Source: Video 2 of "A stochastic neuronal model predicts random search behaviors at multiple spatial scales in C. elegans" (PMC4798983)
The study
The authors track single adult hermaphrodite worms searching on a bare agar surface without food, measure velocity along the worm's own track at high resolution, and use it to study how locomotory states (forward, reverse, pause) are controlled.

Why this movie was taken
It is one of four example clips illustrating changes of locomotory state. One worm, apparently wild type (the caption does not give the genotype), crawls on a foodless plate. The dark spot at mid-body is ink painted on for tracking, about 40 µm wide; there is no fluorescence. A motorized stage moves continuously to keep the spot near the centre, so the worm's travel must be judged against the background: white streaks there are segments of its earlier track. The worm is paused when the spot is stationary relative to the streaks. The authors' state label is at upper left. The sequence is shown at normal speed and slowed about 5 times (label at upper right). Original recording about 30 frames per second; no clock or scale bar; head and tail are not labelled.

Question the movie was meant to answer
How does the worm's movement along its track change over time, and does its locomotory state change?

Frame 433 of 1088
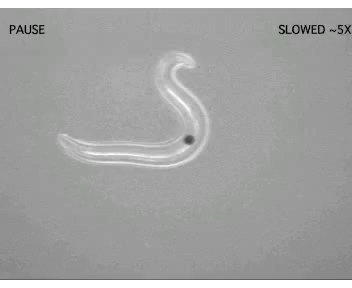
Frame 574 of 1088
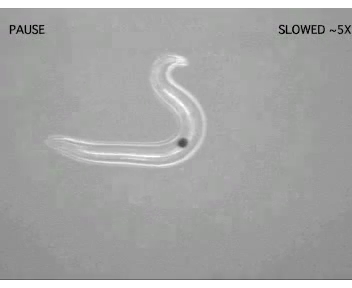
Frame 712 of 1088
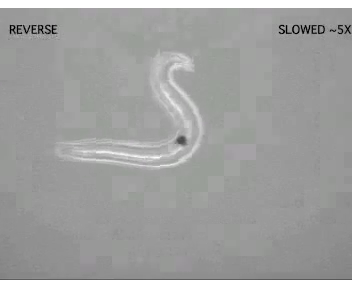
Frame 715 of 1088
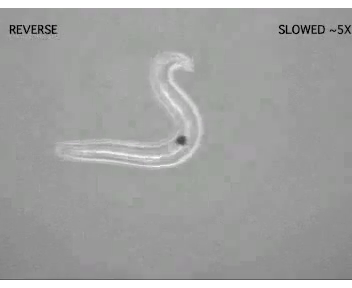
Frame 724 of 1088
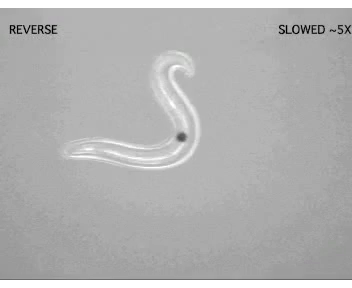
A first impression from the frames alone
The head extends and then draws back before the midbody reverses, while the head half looks almost straight. In the frames, the straight-line distance from head tip to spot grows slightly as the head tip straightens (about 528-574). It then falls by roughly a tenth by 683, before the spot slips tailward and the label changes. The head half looks nearly straight at 683, so visible in-plane bending does not readily explain the loss. I infer either axial shortening, by dorsal and ventral head or neck muscles contracting together, or a head lifted out of the imaging plane. Either could be an early sign that a reversal command reaches the head before the trunk. It could also be an abandoned forward probe followed by withdrawal. The event occurs once, and the replay only repeats it.

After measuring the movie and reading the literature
Paused worm's nose tip shortens, then partly re-extends
In one pause of one worm, the front half looked about a tenth shorter for a fraction of a second, mostly near the nose, but it sprang partly back before the worm reversed, so the clip does not show that the head leads the reversal.

The first reader saw the head extend and draw back late in a pause, and wondered whether a reversal command reaches the head before the trunk. The withdrawal is real, but it is one event in one worm. What causes it cannot be tested here: that needs a side view or focal stack, and many aligned transitions.

The midline from head tip to ink spot falls from 140 to 127 px (9.5%) by frames 676-692, while the tail side stays at 116-118 px. The real-time copy of the same recording shows 142 to 126 px, so compression did not make it. The early 'extension' is mainly straightening; arc length hardly changes.

Two things were missed. First, the head returns to 133 px by 693-702, before the spot turns, and stays flat as the reversal begins. The withdrawal is therefore largely released within the pause. Second, the loss is mostly near the nose: at 668-676 trunk texture moves only 2-3 px, and a compression model fits best when it acts distally. The nose blunts, becomes a thin point, then goes diffuse.

I infer that the nose tilted out of the image plane in an exploratory movement. The head is known to move in all directions (PMC4424945). Evidence against this deserves equal space. Tip brightness and width were as high at other times with little or no shortening. The neck widens 4% and a volume proxy barely drops, as contraction would give. Texture correlations are low, a rigid shift fits the trunk nearly as well, and by 702-709 trunk texture is back 6 px.

A known contraction is a minority rival: the anterior defecation step, about 3 s after a posterior one (PMC10349088). The tail is shorter about 2.3 s earlier, but a tail hook biases that. No expulsion is visible, and the worm reverses when backing is normally suppressed (PMC4657007).

The link to reversal is weak. One of two measured pause-to-reverse transitions shows withdrawal: Video 3 has none, though streaks limit its later frames. Video 1 never reverses, yet its head arc drifts between 107 and 125 px. Video 4 is unmeasurable; by eye its head is blunt before forward movement.

The source passages and Figures 1 and 4 concern the spot, not head length; other figures were not opened. My searches found no report of head withdrawal before backing, and this single ambiguous event does not establish one.

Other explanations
1. True axial contraction of head/neck muscles, unrelated to defecation, including withdrawal of a forward probe: about 21%. For: +4% local width, near-constant volume proxy, 6-px trunk texture shift later. Against: most loss is in about the last 22 px, which would need roughly 40-50% contraction there without comparable widening.

2. Anterior step (aBoc) of the defecation motor program: about 16%. For: aBoc is a neck-muscle contraction-relaxation beginning about 3 s after pBoc starts (PMC10349088), and contractions give 4-6% body-length fluctuations (PMC4657007); total length falls about 5% here. The tail arc is short and wide earlier (117.5 px at 190-215, 107.1 at 341-360, 116 by 601-640), about 2.3 s before the head minimum if 30 fps. Against: a tail hook forms then and biases the midline; no expulsion seen; published inter-contraction epoch 4.5 s; backing is normally suppressed during and after aBoc but this worm reverses; the program depends on food.

3. Reversal command reaching the head first: about 5%. For: precedes a reversal in 1 of 2 measured transitions. Against: partial rebound before the spot turns, flat arc at onset, none in Video 3.

4. Segmentation, compression or spot shift alone: about 3%. Seen by eye in both copies; tail side unchanged; shift accounts for 2-3 px at the minimum.

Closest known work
Nearest: PMC4424945 (opened by keyword), which states that the head moves in all directions and measures non-planar posture in 3-D. Same: out-of-plane head movement. Different: not pauses or reversal onset on agar. Left as new: one example timed within a reverse-pause-reverse stutter, cause untested.

PMC4657007 (opened by keyword): body-length troughs of 4-6% from defecation contractions and their timing with backing. Same: brief shortening near backing. Different: longer interval, backing suppressed after aBoc.

PMC10349088 (opened by keyword): aBoc, a brief neck contraction-relaxation about 3 s after pBoc starts. Same: transient anterior shortening. Different: no pause-to-reverse link.

PMC3604732 (abstract only): irregular head movement on agar, measured in plane.

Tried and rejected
Uniform axial shortening of the whole head half: rejected as main cause, the fit is worst when compression begins near the spot. Compression artefact: rejected by the real-time copy. Spot slip as whole cause: 2-3 of about 13 px at the minimum, but perhaps most of the later 7-px deficit. Volume conservation: indecisive. Tip brightness as a tilt marker: not specific. Head arc in Video 4 and late Video 3: failed, streaks join the mask. First batch over all movies returned no output. Searches for head retraction before reversal found no report.

